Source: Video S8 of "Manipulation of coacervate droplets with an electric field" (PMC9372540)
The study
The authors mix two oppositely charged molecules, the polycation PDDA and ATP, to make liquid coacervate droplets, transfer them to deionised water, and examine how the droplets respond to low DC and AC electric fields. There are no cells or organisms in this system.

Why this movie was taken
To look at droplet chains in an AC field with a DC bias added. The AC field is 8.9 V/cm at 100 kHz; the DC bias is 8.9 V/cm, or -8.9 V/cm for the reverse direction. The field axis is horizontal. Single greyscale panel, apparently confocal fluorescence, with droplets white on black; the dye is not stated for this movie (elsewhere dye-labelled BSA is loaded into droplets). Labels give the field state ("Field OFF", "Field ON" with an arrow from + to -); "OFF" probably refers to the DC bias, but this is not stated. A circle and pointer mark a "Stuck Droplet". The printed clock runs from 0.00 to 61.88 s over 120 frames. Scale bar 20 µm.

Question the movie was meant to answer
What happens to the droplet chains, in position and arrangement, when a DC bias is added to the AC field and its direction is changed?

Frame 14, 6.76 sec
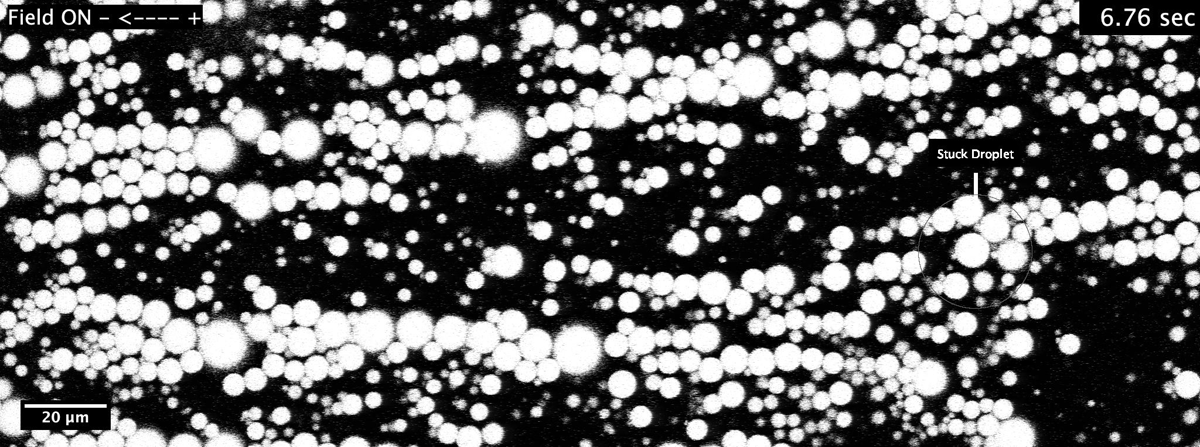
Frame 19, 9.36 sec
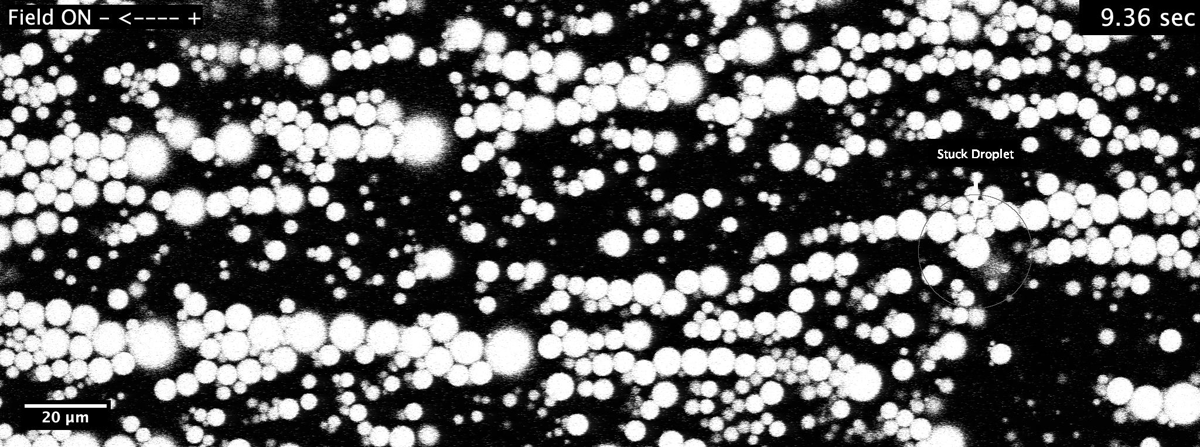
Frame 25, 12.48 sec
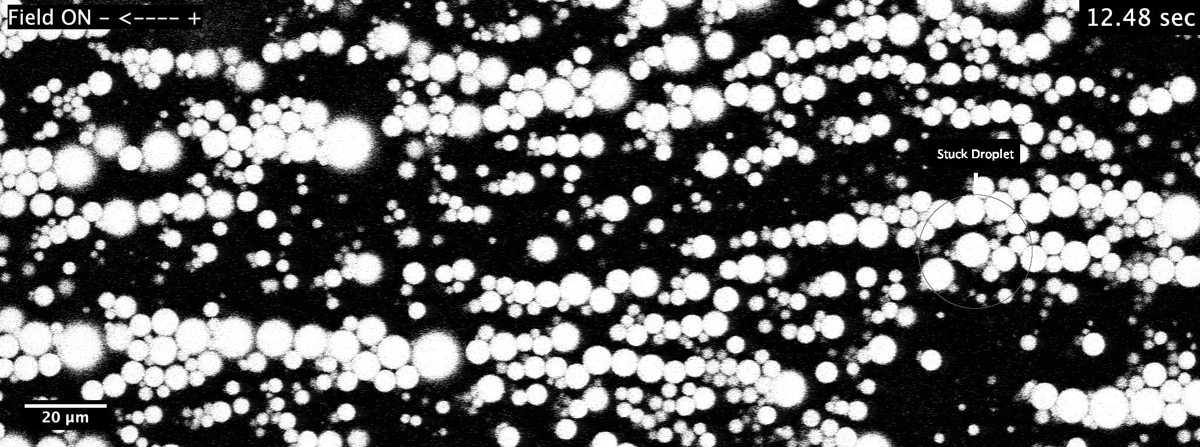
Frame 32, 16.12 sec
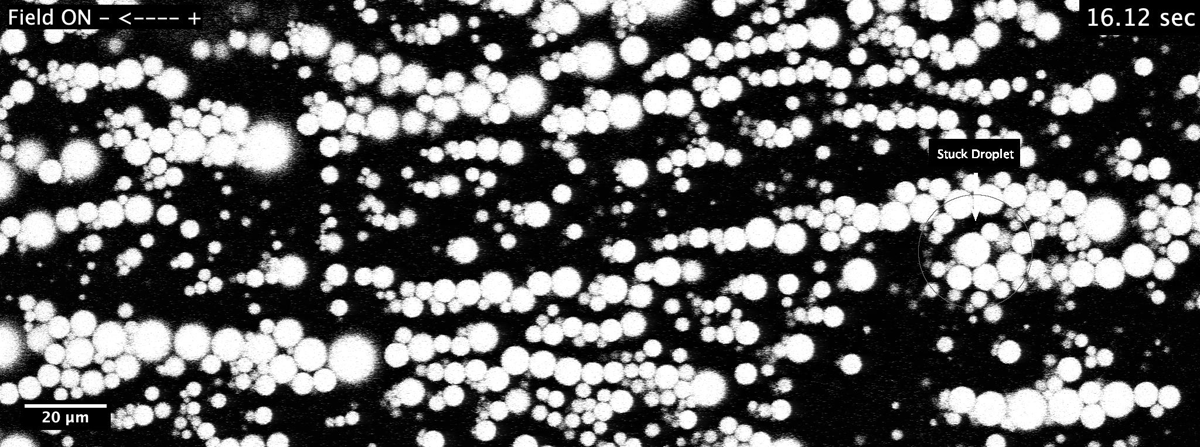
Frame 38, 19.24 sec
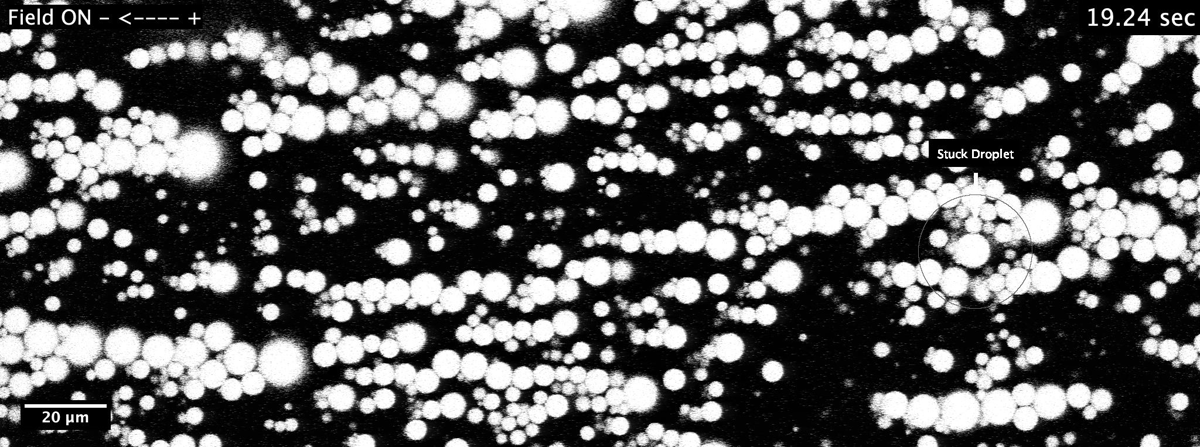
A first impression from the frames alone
DC bias gives larger droplets a reversible, one-sided cap of small droplets on the negative-facing side. Frames: small droplets gather on the negative-facing side of larger ones under bias, on the opposite side after reversal, and come loose without fusing when the bias lapses. Isolated pairs and rosettes show the same polarity. Known: faster large droplets could sweep up slower small ones, and AC dipoles attract end to end. Inference: small droplets also cling to the negative-facing side of the immobile anchor, where overtaking is impossible. Shelter in its lee, electroosmotic circulation around the droplet, or a one-sided ion or polycation gradient that attracts small droplets (diffusiophoresis) may therefore contribute. A field-selected contact side without fusion would be a switchable way to dock protocells.

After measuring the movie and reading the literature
Biased field packs small droplets ahead of large
When a steady field is added to an oscillating one, small coacervate droplets collect on the side of most larger droplets that faces the negative electrode and switch sides within seconds of reversal; the one droplet stuck in place shows the same side, though intermittently.

What could not be tested comes first: no movie opened repeats AC with a DC bias, there is one anchored droplet, and neither water flow nor ion gradients were imaged. The cause is therefore inferred.

The one-sided cap is real in this movie. Before bias, small droplets touch both poles of larger ones equally (54 left, 53 right, frame 4). Leftward bias gives 69 to 13 (frame 35), and after reversal 13 to 57 (frame 100). The negative side is favoured by 80% of 95 large droplets and then 74% of 94, so about a quarter do not follow. Each change takes a few seconds. Near-equal pairs show no polarity, although the smallest size bin is weaker than the trend predicts. A bundle without stated bias shows none, and chains form on both sides of a giant droplet.

For moving droplets this is probably ordinary. Small droplets lag larger ones by about 0.4-1.2 pixels per frame. That is enough to close gaps ahead and open gaps behind in the observed time, with AC attraction holding the contact (inference). When bias ends, drift and lag weakly reverse, and one clear rosette opens without fusion, so the opening is not simply release of an attraction. The source paper plots speed against size, and a later study finds the same in liquid coacervates. Drift here is faster, and depends less on size, than that plot suggests, so common wall flow is likely (inference).

The stuck droplet is the interesting part. Neighbours stream past to the negative side, so overtaking would load its positive side. Yet material rests more on the negative side in both phases (excess 0.29 and 0.21), beyond 60 random fixed sites, and close-ups show small droplets there. Against this, frames 18-34 and 89-108 are neutral, or opposite with a short window, when chains touch or strip the droplet. The first reader's view that overtaking is insufficient is therefore weakly supported, for one droplet. Slip flow, lee shelter, electrohydrodynamic flow and ion gradients cannot be separated. S13, where bead clumps reach the leading pole, is only suggestive.

The passages and figures of the source paper I looked at do not report the cap. Reversible large-small association in DC fields is known for plastic beads, without a stated side. What remains new is the measured contact side in non-fusing coacervates. Many anchors, tracers and pressure flow at matched speed would decide it.

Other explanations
1. Mechanical overtaking alone (15% as sufficient). For: lag and switch time; it may suffice for all moving pairs. Against: anchor holds small droplets downstream, n=1.
2. Lee shelter at the anchor in a wall electroosmotic stream, plus AC attraction (30% as contributor there). For: speeds differ only about 10% across sizes, and drift near 5 µm/s exceeds Fig. 3C for droplets of these sizes at 7.1 V/cm (near zero at 5-8 µm), so common flow is likely (inference). Against: Stokes flow is fore-aft symmetric; does not explain moving pairs.
3. Electrohydrodynamic or polarisation flow (25% as contributor). For: S13 clumps run to the leading pole and flip; supplement expects asymmetric external flow. Against: giant droplets, clumps may be inside or at the interface.
4. Diffusiophoresis (5-10%). Not excluded and not measured.
5. Artefact (<2%). Frame shifts are smooth, the sign reverses, equal-size and pre-bias pairs are null.

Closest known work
Nearest: PMC9372540 (source, opened). Same system, size-dependent DC speed, AC attraction. Differs: no contact polarity reported.
PMC11053090 (opened by passages): liquid coacervates move faster when larger in DC field. Same driver; differs in DC only and fusing droplets, no one-sided docking in passages read.
PMC11722557 (opened by passages): large and small PMMA particles form reversible co-flocs in a DC field. Same large-small association; differs in solid particles and bulk sedimentation readout, no decorated side found.
PMC9866174, PMC10558450, PMC4756681: search openings only; none states this cap.
Left as new: measured, size-ordered and reversible choice of contact side in non-fusing coacervates under AC+DC, plus a single anchored example.

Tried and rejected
First anchor search used a wrong centre and gave no data; corrected in a check. Integer-pixel medians hid most of the lag; means were used. No second immobile droplet was found. Anchor ring means were ambiguous; persistence was tried with windows of 4, 6, 8 and 12 frames and 60 random fixed sites, keeping all results. S12 excludes only a strong polarity.

